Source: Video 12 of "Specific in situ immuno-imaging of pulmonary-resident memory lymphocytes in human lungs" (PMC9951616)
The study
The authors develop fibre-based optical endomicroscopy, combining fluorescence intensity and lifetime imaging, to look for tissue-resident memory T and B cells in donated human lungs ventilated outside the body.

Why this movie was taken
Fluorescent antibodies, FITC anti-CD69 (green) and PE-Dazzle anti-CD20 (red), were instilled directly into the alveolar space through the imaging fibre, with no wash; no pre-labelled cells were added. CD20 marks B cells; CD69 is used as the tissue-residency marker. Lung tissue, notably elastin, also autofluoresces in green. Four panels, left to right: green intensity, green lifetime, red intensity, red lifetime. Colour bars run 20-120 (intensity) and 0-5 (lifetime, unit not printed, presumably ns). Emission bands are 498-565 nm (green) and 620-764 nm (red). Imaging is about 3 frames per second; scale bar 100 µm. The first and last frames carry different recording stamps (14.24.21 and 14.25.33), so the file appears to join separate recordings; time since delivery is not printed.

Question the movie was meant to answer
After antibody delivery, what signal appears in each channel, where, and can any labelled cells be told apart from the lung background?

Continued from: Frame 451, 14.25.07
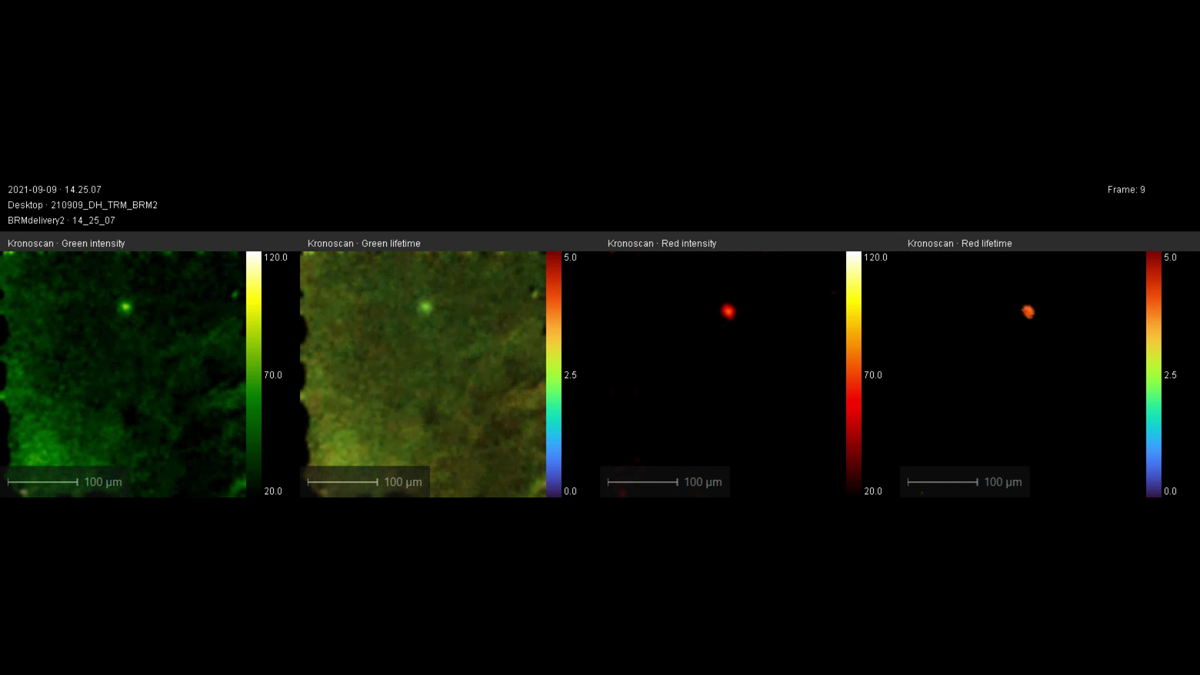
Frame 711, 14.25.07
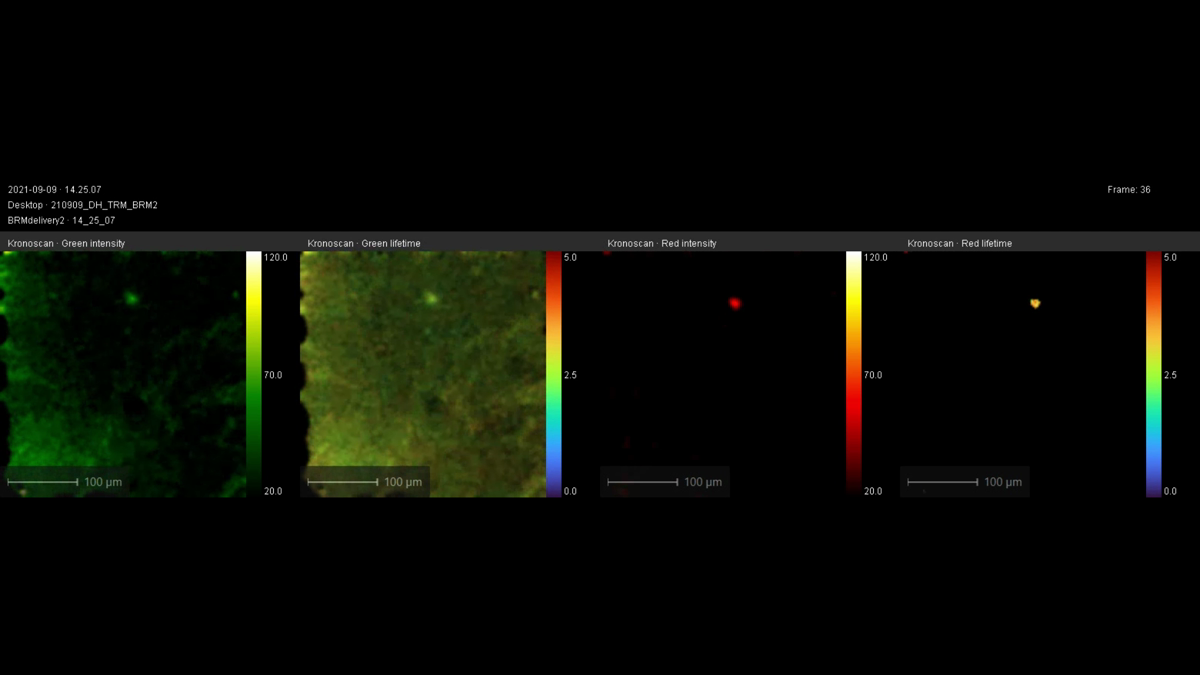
The suspected cell stays lodged in the tissue for about seven seconds, drifting only about 5 µm, then jumps roughly 15 µm within the last second or so. The dark gap in the tissue shifts the same way, so ventilation or probe movement probably carries both; the cell is not crawling. This is another passive slide without detachment, which supports adhesion but not residency.

FITC-band haze thins unevenly around the cell while persisting along the far side of the field. Antibody-laden fluid may be draining from between fibre and wall, or the contact depth may be changing. The cell's FITC-band signal declines unevenly along with the haze, and most of its loss comes before the jump. Its PE-Dazzle-band signal dips, recovers, and drops clearly with the jump. A slow change in depth, ending in a step out of best focus, explains both; gradual FITC bleaching or loss of overlying fluid light may add to the earlier decline.

Its PE-Dazzle-band lifetime drifts down from about 3.9 to 3.2, starting before the clear dimming. Since the earlier dimming came with a longer lifetime, the shift looks more like measurement variability than a progressive change of emitter. CD20 labelling and macrophage autofluorescence remain unresolved.

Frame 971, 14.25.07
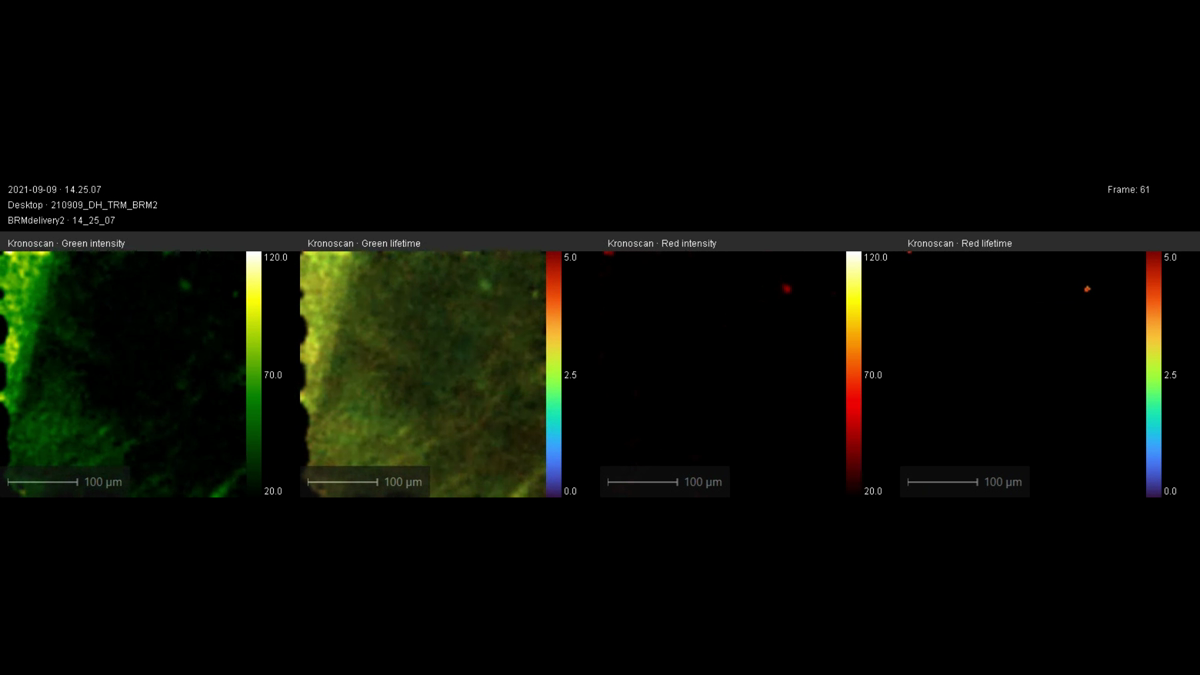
The suspected cell rides with sliding tissue, moving roughly 75 µm in about eight seconds: about half in the first second or so, then slowly to a brief pause, then a last step of nearly 20 µm. A brightly fluorescent band enters from the field edge behind it and advances in nearly the same steps, so probe movement or ventilation probably carries both. The cell remains attached through its longest slide in this recording, but this still does not show residency.

The band's straight, oblique edge and coarse texture suggest thicker elastin-rich wall or vessel, although a trapped layer of antibody is possible. Most of it is far brighter than the cell in the FITC band yet gives no PE-Dazzle-band signal, further evidence against spillover as the cell's source.

The cell dims with each slide: its FITC-band signal falls most during the first rapid move, while its PE-Dazzle-band signal dips there, recovers, and falls most at the final step. Dimming tied to movement fits defocus better than bleaching. Its PE-Dazzle-band lifetime rises, from about 3.2–3.7 to 4.2, beginning before that final loss. CD20 labelling and macrophage autofluorescence remain unresolved.

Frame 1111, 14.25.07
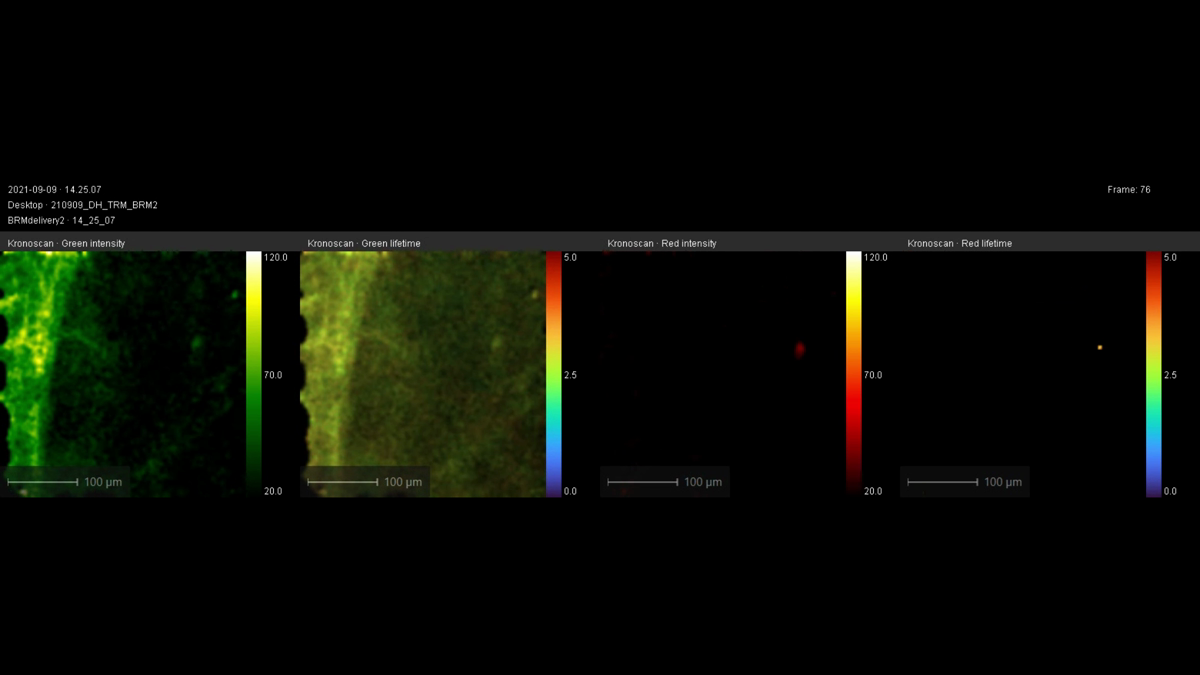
The suspected cell stays lodged in the tissue, creeping only about 15 µm over roughly four seconds before sliding a further 70 µm or so within about a second, most of it in one exposure. That final speed is far beyond lymphocyte crawling. A fresh stretch of the bright band enters as the adjoining haze leaves, so probe movement or ventilation probably carries both; adhesion again looks likely, residency remains untested.

The new stretch resolves into branching strands, one reaching thinly out of the band. This favours elastin-rich wall or vessel over a trapped antibody layer, though antibody may still coat it.

The cell's PE-Dazzle-band lifetime readout shrinks and drops out while its intensity remains visible, then returns as the cell brightens and stretches along its path at the start of the slide, reading about 3.5. It shrinks again to a few pixels near 3.3 when the slide carries the cell on and dims it. These values therefore probably reflect scarce photons, making the earlier lifetime swings weak evidence about the emitter. Refocusing explains the brief brightening, and motion smear the stretched outline, better than any change in the cell.

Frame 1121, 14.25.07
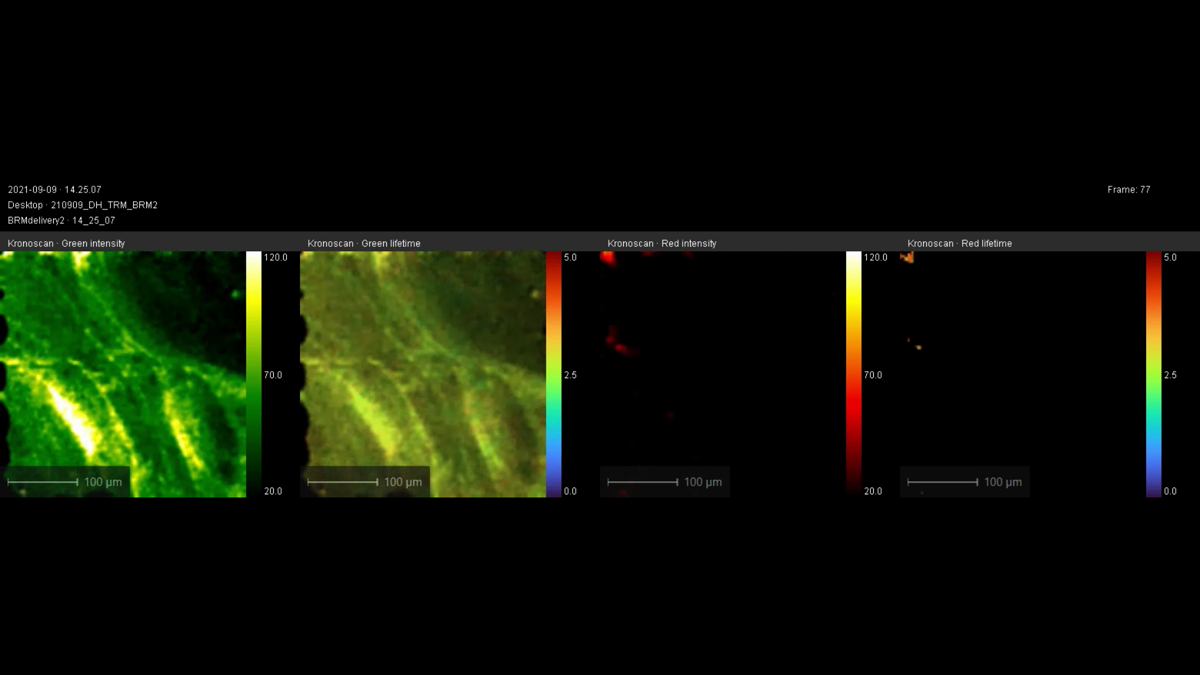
The fibre tip jumps to another stretch of lung within one exposure, about a third of a second, and the tracked cell is lost. A slide in the band's earlier direction would have carried it out of the far side of the field, so its disappearance says nothing about detachment or antibody loss. Probe movement or a breath is probably responsible.

The new site is a dense network of branching and crossing strands, strongly favouring elastin-rich wall, perhaps around a vessel or airway. Its most saturated strands give no PE-Dazzle-band signal, again arguing against simple spillover.

PE-Dazzle-band signal appears in two places: a corner patch with lifetime near 3.6, and a fainter irregular pair nearer 3.3. The corner is weak evidence for a cell, because that part of the field rim has glowed faintly in this band in most earlier exposures; bright tissue behind it may have strengthened the glow. The ragged pair could be CD20-positive B cells, antibody clumps, autofluorescent macrophages or one cell broken up by motion during the scan. Neither stands out in the FITC band against this bright tissue, so CD69 is unresolved and no second candidate is established.

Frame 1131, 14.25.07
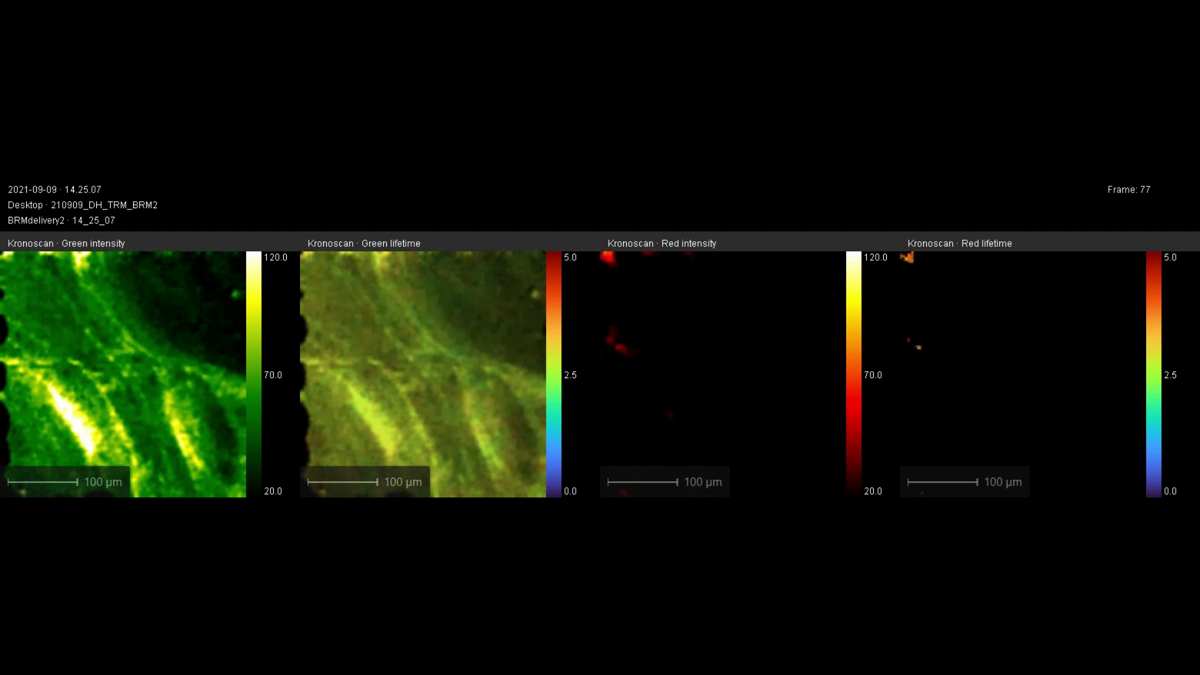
The lung shows no change here: the printed count stays at 77 and the fine grain repeats in every channel, so this is almost certainly one held exposure. It cannot show whether the ragged PE-Dazzle-band pair rides with the tissue, as the first candidate did, or floats as antibody clumps would. Its persistence here is therefore not evidence of adhesion or residency.

The strands run alongside a darker region with a curved border, which would fit elastin-rich wall bounding an airspace, though a deeper or poorly contacted area could look the same. The corner patch is cut off by the field edge, so its size cannot be compared with a lymphocyte's. Its lifetime near 3.6 falls within the first candidate's range, but that range is too wide to identify it as a cell. For the pair, CD20 labelling, macrophage autofluorescence and antibody clumping all remain possible.

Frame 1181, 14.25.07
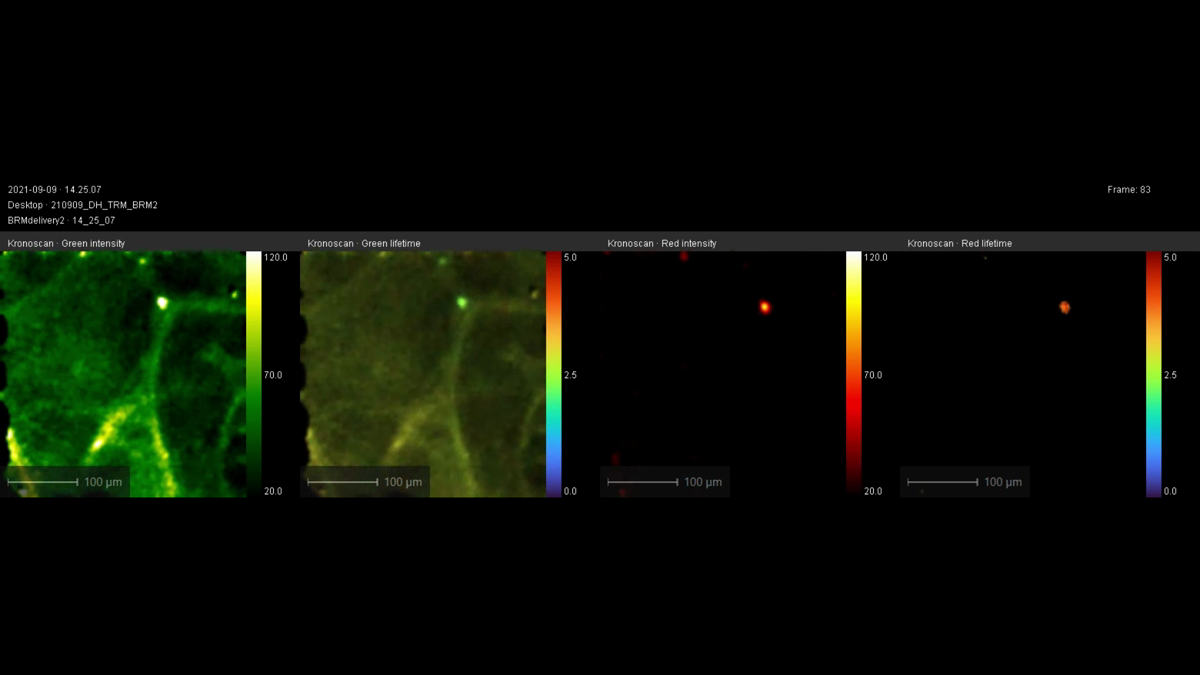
The fibre tip lands on finer lung tissue within one exposure, and here a suspected cell stands out from its background more clearly than any before. Thin elastin-like strands, without PE-Dazzle-band signal, enclose a darker space roughly 100–130 µm across, which would fit alveolar walls around an airspace, the first convincing mesh here.

The cell, about 15 µm across and saturated in the FITC band, sits where two strands meet. It moves about 40 µm in the next exposure, then about 10, then only a few over the last second. It stays at the bend as the strands shift and deform, so tissue probably carries it; that supports adhesion, not residency.

Its FITC-band lifetime, near 2.3, is clearly shorter than the walls', and its PE-Dazzle-band lifetime settles near 3.7–4 after starting lower, arguing against elastin or simple spillover. A CD69-positive B cell is plausible, but macrophage autofluorescence or uptake and antibody clumping remain. Whether it is the earlier candidate is unknown. Fainter FITC-band spots nearby, with weak intermittent PE-Dazzle-band signal, may be further cells.

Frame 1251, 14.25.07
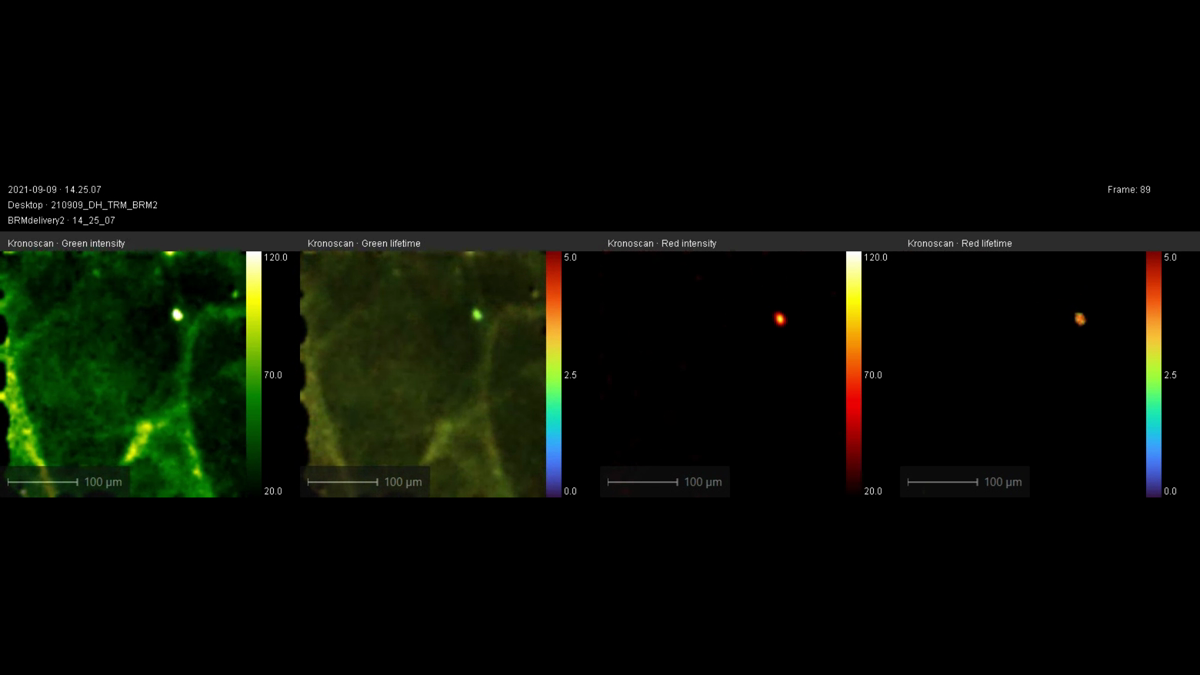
The suspected cell no longer tracks the wall it seemed attached to. Over about two seconds it glides steadily by roughly 30 µm, far faster than lymphocyte crawling, while the elastin-like bend moves further in much the same direction, opening a gap of about 20–25 µm. This weakens my earlier reading that the cell was fixed at the bend. It may adhere to another layer, perhaps a wall lying face-on to the fibre, or sit loosely in fluid. Breathing or probe pressure probably makes these layers slide and deform unevenly.

A thick bright wall enters opposite, so the walls now outline a rounded space roughly 200 µm across, a plausible size for a human alveolus. Haze around the cell thins, yet the cell stays bright in both bands, so its signal does not depend on local background. Lifetimes are near 2.3–2.4 (FITC band) and 3.5–3.9 (PE-Dazzle band), compatible with the same emitter. A faint FITC-band neighbour travels about 65–70 µm from the cell and loses the weak PE-Dazzle-band signal it had, while other such signals at the field edges vanish unconfirmed. CD69-positive B cell, macrophage and antibody clump all remain possible.

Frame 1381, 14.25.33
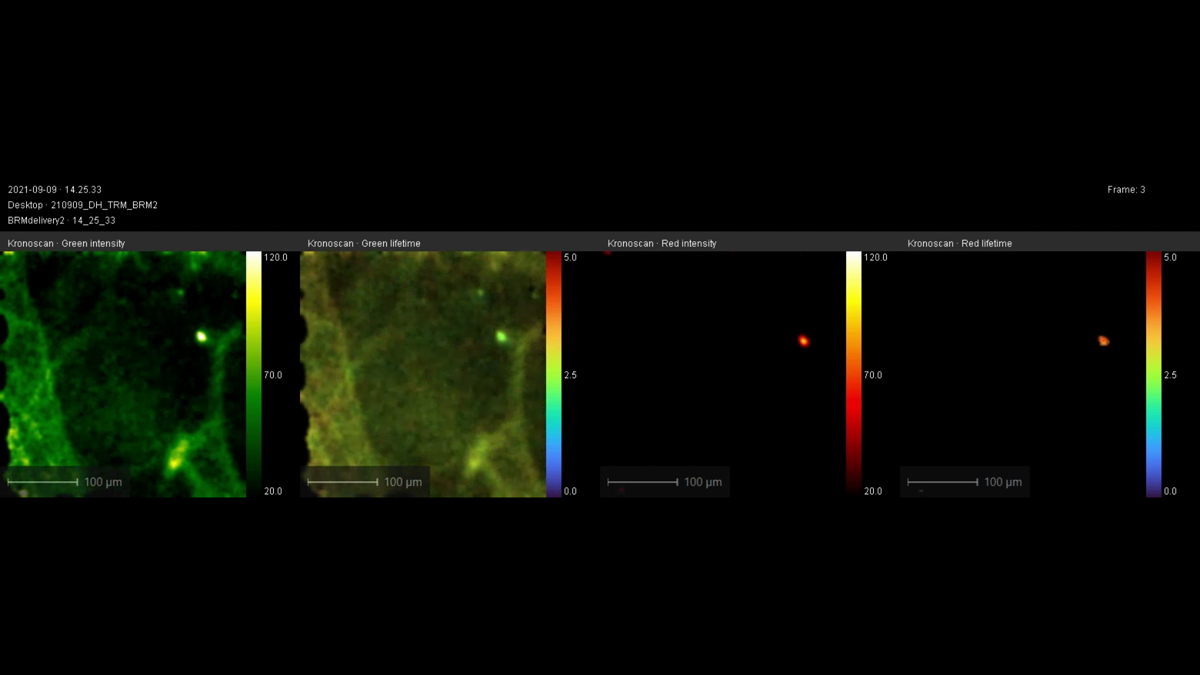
The suspected cell now travels with the alveolar walls, keeping roughly the 20–30 µm gap from the bend. It moves about 45 µm: about 20 µm in the first second or so, then more slowly to a near-pause, then several micrometres more into a new recording. The scene shifts little across that join, so this is almost certainly the same cell. The opposite wall advances by a similar distance, exposing a broad, mottled sheet that could be septum lying partly face-on to the fibre. Ventilation or probe pressure probably carries everything together. This restores the case for attachment, perhaps to a face-on wall, and makes free floating less likely; residency is still untested.

The cell's PE-Dazzle-band signal fluctuates and ends weaker, while its FITC-band core stays saturated. Saturation could hide matching FITC loss, so the ratio cannot identify antibody loss or bleaching.

The faint FITC-band neighbour travels alongside at a constant distance of about 70 µm, with a lifetime slightly shorter than the background. It gives a weak PE-Dazzle-band signal again for about a second early in the interval, then none. A CD69-positive T cell is therefore less convincing; a dim cell or particle weak in both bands fits as well.

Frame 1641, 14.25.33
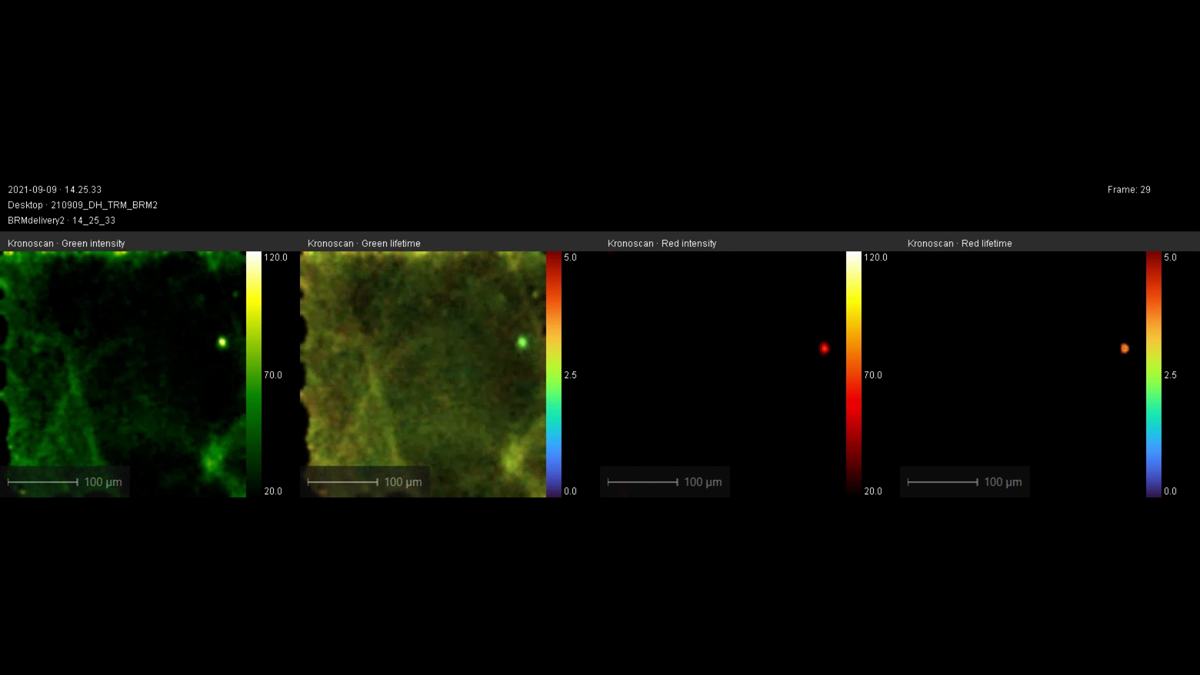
The suspected cell keeps drifting with the alveolar walls, but they do not move as one sheet. Over about nine seconds it shifts roughly 30 µm in small slides separated by pauses of about two seconds, far above the roughly 3–9 µm/min reported for T cells crawling in mouse liver [PMC3743839]. The opposite wall advances about 40 µm in the same direction and the bright strand patch below the cell about 50 µm, while the neighbouring bend leaves the field. This weakens the simple shared-ride picture I gave last time. Uneven stretching, or the cell lying on another layer, such as a face-on wall, could explain the difference; loose attachment is again possible.

The mottled sheet fades as a sharper wedge and a thin branching strand appear, probably as the fibre tip samples a different depth of septum. The cell's FITC-band core is slightly less saturated by the end; its PE-Dazzle-band signal fluctuates without steady loss. Lifetimes stay near 2.3 (FITC band) and 3.6–3.9 (PE-Dazzle band), so its identity remains unresolved.

The faint FITC-band neighbour stays about 70 µm away throughout, without clear PE-Dazzle-band signal, though it fades close to background by the end.

